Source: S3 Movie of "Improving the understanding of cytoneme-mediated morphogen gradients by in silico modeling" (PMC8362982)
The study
The authors build a computer model of how the signalling protein Hedgehog (Hh) is distributed across a tissue, and compare it with measurements in two Drosophila epithelia, the wing imaginal disc and the pupal abdominal histoblast nests. In both, posterior (P) compartment cells produce Hh and anterior (A) compartment cells receive it.

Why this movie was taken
To follow Hh and the response to it in the living pupa. The dorsal abdomen (segment A2), which contains A and P histoblast nests and larval epidermal cells, was filmed overnight. Green is Hh:GFP BAC, tagged Hh, used to see Hh in the producing P cells. Red is EnhancerPtcRed, a reporter of ptc transcription in response to Hh, used to see the receiving A cells. No other treatment is mentioned. Single merged panel; confocal stacks about 30 µm deep, 40x, every 2 min according to the methods; no clock is printed. Scale bar 30 µm. Anatomical orientation and exact pupal age are not stated.

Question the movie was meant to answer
How do the cells of the dorsal abdomen and the two fluorescent signals change over time, and where is each signal found?

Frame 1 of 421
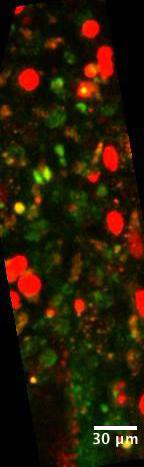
The dorsal abdominal epidermis of this pupa is a sheet in transition: large, polyploid larval epidermal cells still cover the surface, while nests of small diploid histoblasts will build the adult epidermis. In other studies, histoblasts proliferate and spread as larval cells are extruded and engulfed by haemocytes. Throughout, P cells make Hedgehog, and A cells receive it through Patched, partly along thin protrusions called cytonemes. Signalling also raises ptc transcription, so Hh:GFP shows the source and EnhancerPtcRed the response; the movie asks whether this pairing holds as the tissue is rebuilt.

At the start, larval cells dominate. The reporter fills smooth round or oval bodies, many about 12–16 µm across, which fits polyploid larval nuclei. They lie mainly along both flanks of a middle zone with weak, patchy Hh:GFP, as expected if a P band signals to A cells on either side. Near the scale-bar end, finer Hh:GFP signal meets a narrow file of small reporter-positive spots, probably a P nest abutting responding A histoblasts. Responding cells thus seem to hug the source. Scattered bodies carrying both signals are ambiguous: they could be haemocytes, debris or autofluorescence. Cytonemes cannot be resolved here, and one frame cannot show migration or extrusion.

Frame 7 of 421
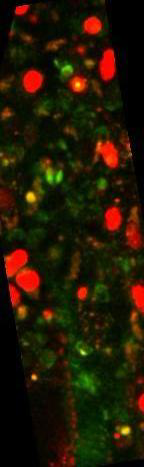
Over these roughly 12 minutes the larval epidermis holds nearly still, while the histoblast file already slides forward and a second, mobile population moves through the tissue. The large reporter-positive larval nuclei keep their neighbours and shift only about 2–4 µm, mostly together, so this could be tissue movement or sample drift. The small nuclei in the file travel about 6–7 µm toward mid-field, further than most larval nuclei, so the presumed A nest is probably advancing along its border with P.

Small bodies behave differently. One carrying both signals and a bright Hh:GFP pair each travel roughly 10 µm, too independently for cells fixed in a sheet. A small reporter-positive body leaves a larval nucleus near the far end and dims, while another moves up against a mid-flank larval nucleus until their outlines merge. That supports the haemocyte reading: they are probably macrophages patrolling beneath the epidermis, with ingested debris giving mixed signals, although direct engulfment is not shown. Their brightness therefore should not be read as Hh production or response.

The file still abuts the Hh:GFP-rich region, so the presumed A/P interface itself is stable on this timescale.

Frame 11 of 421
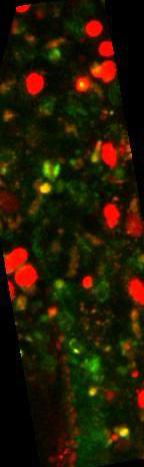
The sheet stays coherent while small bodies circulate through or beneath it, and one of them appears to cross a larval nucleus. The body that merged with the mid-flank nucleus is no longer separate by the next frame; an Hh:GFP-rich body takes its place at the contact, the nucleus bulges on its opposite side for about four minutes, then it is a smooth oval again with a small reporter-positive spot just beyond. That fits a small cell slipping over or beneath the nucleus, not engulfment, though the spot may be a different body.

At the far-end edge, two reporter-positive bodies that had overlapped from the start separate with a clear gap. Both are smooth, uniform and close to nuclear size, so they are probably two larval nuclei.

Nearby, a small reporter-positive body is lost from one spot as another appears beside a mixed-signal body, and both then press against the lower nucleus. This could be one fast cell or two at different depths. A rounded Hh:GFP body with a bright cap travels about 15 µm in 8 minutes, a plausible haemocyte speed.

Larval nuclei at opposite ends creep 2–3 µm toward each other, so the sheet may be deforming, not just drifting. The presumed A/P interface holds.

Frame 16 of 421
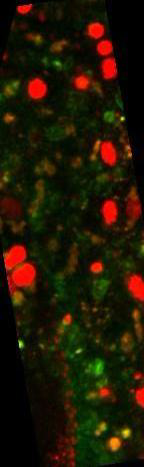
Small mobile cells keep crossing the epidermis without visibly harming the larval nuclei they meet. The mixed-signal body pressed against a flank nucleus slides over it and is gone by frame 15, leaving a smooth, intact oval. A nearby smaller reporter-positive nucleus likewise loses the mixed-signal spot at its centre over about six minutes while staying put. Both look like transient overlap at different depths, probably haemocytes passing beneath, so the "pressing" I described last time was not engulfment.

The bright Hh:GFP pair in the middle zone breaks up within one frame, and its mixed-signal neighbour vanishes by frame 16; leaving the imaged depth fits better than a change in Hh production. Two small reporter-positive bodies travel roughly 10–12 µm, one of them to the tip of the histoblast file, so it is probably not a histoblast.

Some larval nuclei still creep a few micrometres toward each other, but not uniformly. The presumed A/P interface persists.

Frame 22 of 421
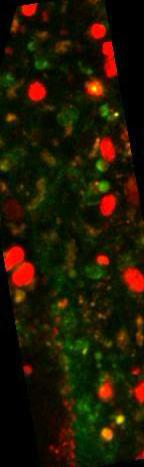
A small reporter-positive body among the far-end larval nuclei now behaves like a wandering cell. It shifts only a few micrometres and becomes angular over about ten minutes, then jumps roughly a larval nuclear diameter in two minutes while its nearest larval nucleus stays put. Its core gains Hh:GFP-channel signal as it moves, so it is probably a haemocyte carrying ingested or autofluorescent material, though another body crossing at a different depth could look the same. If this is the body I earlier called a stationary nucleus, that reading was wrong.

Rounded Hh:GFP bodies gather beside two flank larval nuclei, which stay smooth and intact, so there is contact or overlap but no visible engulfment.

The sheet deforms unevenly: the flank nucleus nearest the presumed P nest moves about 5 µm toward mid-field, while the paired nuclei on the opposite flank barely move. The body at the histoblast file's tip advances roughly 10 µm and dims. The small nuclei along the whole length of the file move the same way by about 4–6 µm, still bordering the Hh:GFP-rich zone, so the nest is advancing as a sheet even while neighbouring larval nuclei lag.

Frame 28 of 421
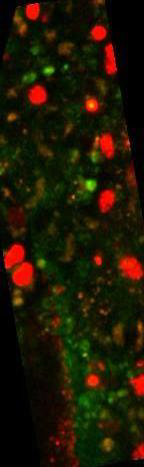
Reporter brightness alone does not identify a larval nucleus here. A rounded reporter-positive body over the presumed P nest has a dimmer, mixed-signal lobe that draws away, then jumps roughly 7 µm in two minutes while the neighbouring flank nucleus shifts much less. The far-end body with the mixed-signal core makes a similar step and looks more compact, supporting its reading as a wandering cell. Both are probably haemocytes with reporter-positive cargo, though a detaching lobe could also be a fragment of a dying cell.

Beside the mid-flank nuclei, a rounded Hh:GFP body brightens and moves off with a reporter-positive speck nearby, leaving the nuclei intact. Two mixed-signal bodies in the P nest fade gradually, by sinking out of depth or losing content.

The sheet keeps deforming unevenly: the flank nucleus nearest the nest and the histoblast file's tip both advance several micrometres toward mid-field, while the paired nuclei stay put. That nucleus also becomes ragged, which could be early breakdown or distortion. The presumed A/P interface holds.

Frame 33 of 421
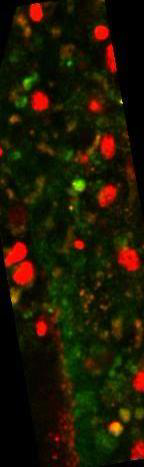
The small reporter-positive body in mid-field now looks motile. It barely moves for about six minutes, then steps roughly 6–8 µm in each of the last two intervals while remaining compact and bright, which suits a haemocyte better than an epidermal nucleus. Beside the histoblast file, another appears within one frame where only a dim blur lay before. Two minutes is too short to make a new reporter, so it probably entered the imaged depth. Over the P nest, a similar body steps about 8 µm, then fades, probably sinking.

The far-end wandering body loses its Hh:GFP core and becomes angular, so that core may have been an overlapping cell rather than cargo.

The sheet keeps shortening between its ends: the flank nucleus nearest the nest advances about 5 µm toward mid-field, and a far-end nucleus moves similarly toward it. The nest-side nucleus stays whole, weakening my early-breakdown suggestion. The file still lines the Hh:GFP-rich nest.

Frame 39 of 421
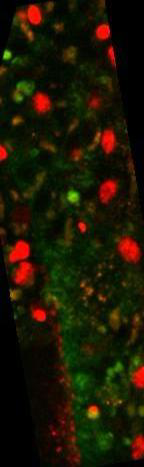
The mixed-signal body over the P nest behaves like a phagocyte carrying sorted cargo. It barely moves for about four minutes, jumps roughly 8 µm in one interval, then creeps on in smaller steps. It was almost evenly mixed at first, but now shows a reporter-positive cap on a mixed-signal base that holds over several intervals. The two parts may be separate phagosomes, since GFP is known to fade in acidic compartments sooner than many red proteins, or two overlapping cells.

The mid-field body I called motile shrinks, dims and disappears, and a similar one appears about 11 µm away at the end. It may have changed depth and returned, but I cannot show it is the same cell.

The reporter-positive body at the file's tip advances steadily by about 9 µm, and the file's tip follows, so the nest may be pushing forward. The steady pace makes this body look more like a displaced larval nucleus than a haemocyte. One of the paired nuclei becomes mottled without breaking up. The presumed A/P interface holds.

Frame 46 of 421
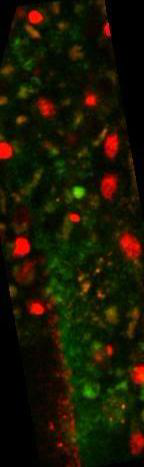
A larval nucleus beside the presumed A nest abruptly loses its reporter, the clearest hint yet of larval cell loss. It is the lower of the paired nuclei: its signal narrows to a diagonal streak over several minutes, then falls to a dim remnant within one two-minute interval. Its partner stays bright, ruling out a general focus shift. Reduced ptc transcription alone should not clear existing protein this fast. The nucleus may be rupturing or sinking as the cell dies or delaminates, but neither extrusion nor engulfment is visible. A far-end larval nucleus also becomes mottled and dimmer, while its smaller neighbour brightens and sharpens, probably by changing depth.

Over the P nest, the mixed-signal phagocyte candidate disappears while a rounded Hh:GFP body moves rapidly toward mid-field, then slows, consistent with a haemocyte. The nearby mid-field reporter-positive body stays compact and only creeps, weakening my motile-haemocyte reading. The file still borders the Hh:GFP-rich zone, and the body at its tip advances another few micrometres.

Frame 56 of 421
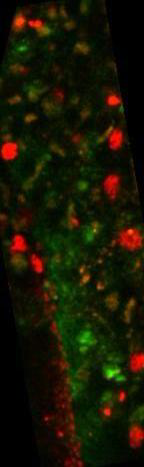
Larval nuclei are now losing reporter at several places, which fits the onset of larval cell replacement, though death is still not proven. The far-end nucleus that was already mottled stays visible for about 14 minutes, then fades to a faint patch within the last few. Another near it shrinks to a sliver and ends as two small spots, suggesting condensation and fragmentation, or departure from the imaged depth. The body at the file's tip also collapses within about four minutes, just as small reporter-positive spots reach past its former position, so the A nest is probably advancing.

My case for the lower paired nucleus weakens: a bright body reappears beside its remnant too fast for new reporter synthesis, so depth or movement may explain its loss.

Over the P nest, lobed Hh:GFP-bright bodies gather and reshape within minutes, like active haemocytes. Two compact reporter-positive bodies travel about two nuclear diameters side by side, perhaps as cargo of one phagocyte. The A/P interface holds.

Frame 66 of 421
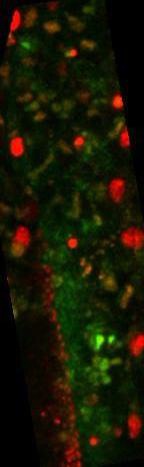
The presumed A nest edge keeps moving into larval territory. The bright body between the file's tip and the surviving paired nucleus disappears within about four minutes, leaving a dim haze and one small spot. The file then extends roughly 12 µm, to the level where that body lay, while the surviving nucleus shifts only about 5 µm. This fits histoblasts taking over from a departing larval cell, although the body may simply have sunk or moved away.

Two smooth, round reporter-positive bodies stand out in mid-field. One appears within a single interval about 13 µm from where the earlier compact mid-field body faded, so it may be that body moved or returned to focus; it then barely moves. The other brightens and sharpens almost in place over about 16 minutes. They could be condensed dying nuclei or bodies changing depth.

Over the P nest, the Hh:GFP-bright cluster moves little at first, then travels about 15–20 µm in the last six minutes with its smaller lobe. The two compact reporter-positive bodies still move together, at times around shared Hh:GFP signal, until one dims, strengthening the phagocyte-cargo reading. Hh:GFP still borders the file.

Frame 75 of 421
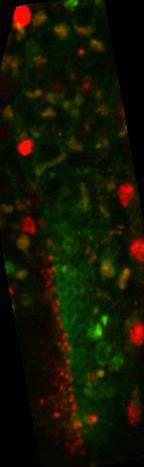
Larval territory keeps losing reporter-positive bodies while the nest edge advances. Both smooth round mid-field bodies disappear: one within about ten minutes, the other shrinking and dimming over about twelve. Granular Hh:GFP signal gathers around the slower one as it shrinks, as expected if a haemocyte engulfs a dying nucleus, although sinking remains possible. At the far end, another body appears abruptly as a doublet, becomes a single sphere, then dims sharply within the last four minutes. That is too fast for reporter synthesis or ordinary turnover, so it probably changed depth.

Over the P nest, several dim mixed-signal bodies move together, then vanish together in one interval while the Hh:GFP-bright pair beside them persists. They were probably contents of one departing phagocyte.

The file's tip advances several micrometres, and the surviving nucleus ahead of it shrinks and dims. Nearer the scale bar the file broadens into scattered spots on its A side, from more responding histoblasts or a shift in depth. Hh:GFP still fills the adjoining P nest.

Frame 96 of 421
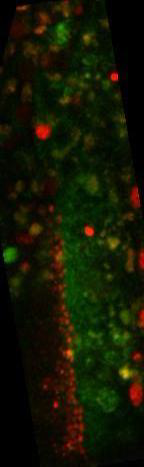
The presumed A nest makes its clearest advance yet, and larval nuclei disappear ahead of it. Over about 42 minutes the file's tip gains roughly 25 µm, nearly two larval nuclear diameters. Nuclei further back move only about 11–16 µm the same way, so the tip probably gains by flow and by more cells at the front beginning to show reporter. The Hh:GFP-rich P nest still lies alongside. The shrinking nucleus ahead of the tip fades within about six minutes as the file draws level, later leaving only dim, granular reporter. The next nucleus moves about 17 µm, away from the tip and toward the P side. In other studies larval cells crawl posteriorly on their own protrusions before turning dorsally (PMC3314956), so it may be migrating, not just pushed.

At the far end, the brightest nucleus elongates, then drops to a dim streak within one two-minute interval. Mixed-signal fragments remain where it had been, beside a granular Hh:GFP body. This looks like a dying nucleus breaking up next to a haemocyte, but sinking is possible and I see no engulfment. Two small, round reporter-positive bodies also appear abruptly, either condensed nuclei or bodies changing depth.

Over the P nest, a mixed-signal body travels with a dimmer reporter-positive lobe, while lobed Hh:GFP bodies gather and disperse and some look vacuolated. That fits increasingly active, cargo-filled haemocytes.

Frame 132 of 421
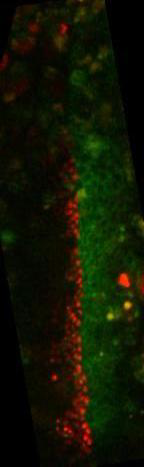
The histoblast nests now take over much of the field, and the source–response pairing goes with them. Over about 72 minutes the A file's tip advances roughly 30 µm, about two larval nuclear diameters, and nuclei further back travel about 20–36 µm with it, so the nest is flowing as a sheet. Dim reporter lies ahead of the bright spots, perhaps from cells that have only recently begun responding. The Hh:GFP-rich P nest extends alongside, becoming broader and more even with a fine, cell-like mesh, as expected of a histoblast epithelium. The reporter spots brighten but stay within a few cell widths of this source, while A territory beyond is mostly dark, consistent with short-range Hh signalling.

The larval nucleus ahead of the tip dims within 12 minutes and is gone by 24, before the file arrives. Mixed-signal bodies also thin out over both nests, probably as haemocytes and debris clear or leave the imaged depth. The interface shifts more than 10 µm toward P, carrying several P-flank nuclei to the field edge, so their loss is not evidence of death. Larval cells migrate posteriorly at this stage in other studies, which may help straighten the bent compartment boundaries (PMC3314956).

Over the P nest, an intensely Hh:GFP-bright body comes and goes, and a reporter-positive one later enlarges and becomes irregular, probably mobile phagocytes or their cargo.

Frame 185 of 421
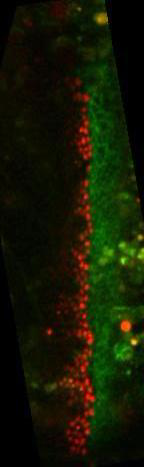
The histoblasts now form an almost continuous epidermal front, and the Hh source and its response elongate together. Over about 106 minutes the A file's tip advances roughly three to four larval nuclear diameters. An isolated reporter-positive spot on its A side travels the same way, suggesting collective flow as well as tip growth, with division probably contributing. The last far-end larval nuclei fade to dim patches, probably by loss, though depth could contribute.

The A/P interface also straightens and shifts toward the P side. Reporter spots sharpen in a band a few cells wide, brightest against the Hh:GFP mesh and dimmer away from it, fitting a graded short-range response. The P epithelium lacks comparable spots; in other studies P cells lack Ci, needed for ptc induction.

Contrary to my last note, haemocytes have not cleared: lobed mixed-signal clusters come and go over P and briefly cross A, and a ring-like Hh:GFP body at the end looks vacuolated. The bright reporter-positive spheres over P are probably cargo.

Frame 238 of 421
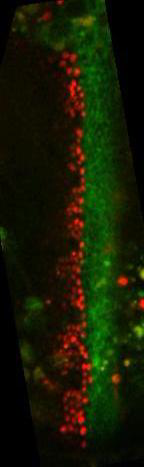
The A and P histoblasts keep sliding forward as one sheet, but the advance is slowing. The A file's tip gains about 18 µm, several histoblast nuclear widths, mostly in the first 70 minutes, then nearly stalls. The isolated reporter-positive spot covers about 20 µm, and so do nuclei at the opposite end of the file, where newly visible nuclei keep the end's outline in place. Nuclei in mid-file travel further, about 30 µm, so the sheet stretches behind them and packs more tightly toward the tip. Granular mixed-signal bodies gather ahead of the tip, probably haemocytes among the last larval remnants.

The A/P interface now shifts slightly toward A, reversing its earlier drift, and stays sharp. Response depth varies along it: reporter reaches several cells into A in some clusters but only one or two between them. Uneven Hh delivery, perhaps by cytonemes, or tissue curvature could cause this.

A lobed Hh:GFP body briefly tints some A spots before leaving, so that mixing was overlap rather than Hh uptake. The Hh:GFP stripe's far edge is now clearer: most bright spheres I placed over P lie beyond or along that edge.

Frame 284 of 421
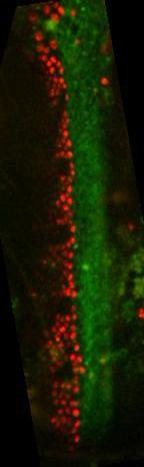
The A file resumes its advance, and the gap ahead of its tip nearly closes. The tip stalls for about 30 minutes, then moves forward as round reporter-positive nuclei enter from beyond the field edge and approach it around a mixed-signal body. In other studies, nests from the two sides of the pupa meet at the dorsal midline, so this may be the opposite A nest arriving; the larger nuclei could instead be surviving larval cells. Alongside, the Hh:GFP mesh spreads and the interface curves toward A, keeping source and response in contact.

The isolated A-side spot shifts toward A with the interface and the Hh:GFP stripe, suggesting whole-sheet movement or drift, not invasion by P cells. The deep and shallow response clusters persist and move with the tissue, so they reflect local cell properties or sheet shape, not a fixed optical shadow or fleeting Hh pulses.

Mixed-signal bodies cross P or touch the interface and leave without lasting change in the nuclei there, consistent with haemocytes still patrolling.

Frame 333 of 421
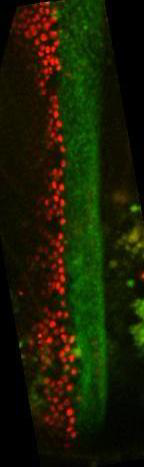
The A histoblasts now form an unbroken responding band, as the remaining gap at the leading end fills. Sparse, mostly larger reporter-positive nuclei there give way over about 98 minutes to a dense group of smaller ones, several cells deep, continuous with the file. Because small nuclei predominate at the end, this favours arriving histoblasts, probably from the opposite nest, over surviving larval cells. Some may also be dividing, but I see no clear mitosis.

The Hh:GFP mesh stays against this band. Both edges of its middle stretch drift one or two histoblast nuclear widths toward A, and the reporter moves with them, so the sheet shifts as a whole without evident A/P mixing. The deep and shallow response clusters persist.

The stripe's far edge sharpens, and the last bright spheres near its leading end disappear. The tissue beyond shows no comparable response band, either because its cells do not respond or because they lie out of depth. Lobed mixed-signal clusters still come and go there, probably haemocytes or deeper autofluorescent tissue.

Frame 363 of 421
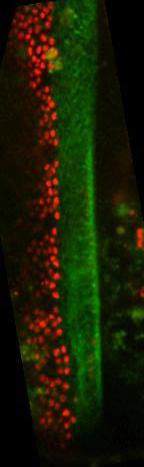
The A/P pattern now holds while the P epithelium changes shape or depth at its far edge. Over about an hour, the Hh:GFP stripe and its responding A band shift together toward A by about one histoblast nuclear width, with little change in stripe width, so the source is being carried with the sheet, not spreading.

From about 20 minutes in, a thin Hh:GFP-rich line builds gradually along the stripe's far edge and lengthens, while the A-facing edge shows no such line. The sheet may be folding or tilting there, stacking more membrane in projection, perhaps as a segmental groove forms; local Hh accumulation is the alternative. No matching reporter band appears beyond it, only isolated bright bodies that change between frames, probably mobile cells or debris.

Mixed-signal bodies cross both ends of the A band, tinting some nuclei for minutes without dislodging them, so haemocyte traffic probably continues. The deep and shallow response clusters persist, favouring a stable, locally set response.

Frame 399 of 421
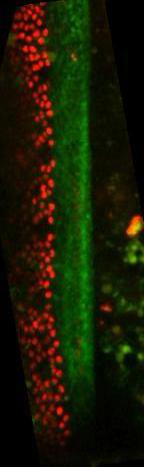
The sheet keeps its A/P pattern while the P epithelium goes on remodelling its far edge. Over about 72 minutes the Hh:GFP stripe and its responding A band move together toward A by roughly another histoblast nuclear width, with little change in stripe width, and the deep and shallow response clusters persist.

The Hh:GFP-rich line, thin and edge-hugging at first, broadens from about halfway through and ends slightly inside a dimmer margin. That suits a fold or tilt rolling through the sheet better than steady local Hh accumulation. Faint reporter-like specks lie near it; they could be noise, overlapping debris or weakly responding cells of the next segment, whose A cells also receive P-derived Hh in other studies.

Beyond the stripe, a granular mass appears within 12 minutes, resolves into globules, then retreats. Its granularity suggests larval fat body or a cargo-laden haemocyte cluster shifting in depth. Mixed-signal bodies cross the A band's leading end and leave its nuclei in place.

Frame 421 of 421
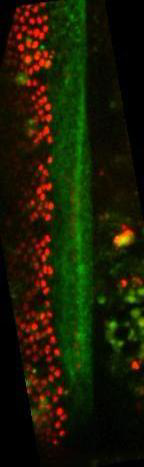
The histoblast sheet ends the movie in a nearly steady A/P arrangement, while its P side keeps remodelling. Over about 44 minutes the A nuclei keep their deep and shallow response clusters against the Hh:GFP stripe, shifting only slightly toward A. The Hh:GFP-rich line sharpens and moves about one histoblast nuclear width further inside the stripe's dim far margin, supporting a rolling fold over fixed Hh accumulation. The faint reporter-like specks persist in a row on its A side, so noise now looks less likely; they could be weakly responding cells tucked beneath the fold.

Beyond the stripe, the bright mixed-signal body turns, changes shape and briefly trails a thin process while keeping its signals partly separate, as a cargo-laden haemocyte might. Other mixed-signal bodies gather at both ends of the A band without dislodging its nuclei.

Overall, larval cells gave way to histoblasts, yet the response stayed within a few cells of the Hh source.

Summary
In the dorsal abdomen, Hh-producing P cells signal to neighbouring A cells, which raise ptc transcription. The movie follows this pairing as histoblasts replace the larval epidermis over about 14 h (at 2 min per frame). At first, large reporter-positive larval nuclei flanked a weak, patchy Hh:GFP zone, and a narrow A histoblast file bordered the P nest at one end. The file was already sliding forward in the first frames, and its nuclei flowed at about 15–30 µm/h until about 7 h, then slowed. Its tip advanced fastest at about 2.5–6 h. From about 1.5 h, larval nuclei faded or disappeared, some before the front reached them; extrusion and engulfment were never resolved. Between about 8 and 11 h, reporter-positive nuclei, probably from the opposite nest, filled the remaining gap. The interface drifted toward P until about 6 h, then toward A with the Hh:GFP stripe and its responding band, while an Hh:GFP-rich line formed along or just inside the stripe's far edge from about 11.5 h. Mobile mixed-signal bodies, probably haemocytes, came and went throughout.

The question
The movie answers this partly: clearly for where the histoblast signals lie, less so for cell fate. Frames 1 and 28 show reporter mainly in large larval nuclei, with Hh:GFP weak and patchy except near the nest. Frames 66–185 show the A file and the Hh:GFP-rich P epithelium advancing side by side as larval nuclei are lost. Frames 238–421 show Hh:GFP in a continuous P stripe and reporter in A nuclei within a few cells of it, with a sharp interface. Individual divisions, larval death, cytonemes and Hh within receiving cells are not resolved. Mixed-signal bodies cannot be read as Hh production or response.

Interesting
Response depth varies along the interface: clusters several cells deep alternate with stretches one or two cells deep, and they persist from frame 238 to 421. Uneven Hh delivery or sheet curvature could cause this. I am confident of the pattern, not the cause. Membrane-labelled cytonemes, depth-resolved stacks and local cytoneme disruption would test it.

The Hh:GFP-rich line builds at the stripe's far edge, then shifts inward (frames 333–421). A rolling fold, perhaps an early segmental groove, is more likely than Hh accumulation, with moderate confidence. Optical cross-sections with a neutral membrane marker would separate them.

Larval reporter flanks the Hh zone on both sides early, but the later histoblast response is strong on one side only. The other side may lack competent A histoblasts, hold only larval cells or lie out of depth; the late row of faint specks may be weak responders. Confidence is low. Compartment and nuclear markers, a wider field and another Hh target reporter would help.

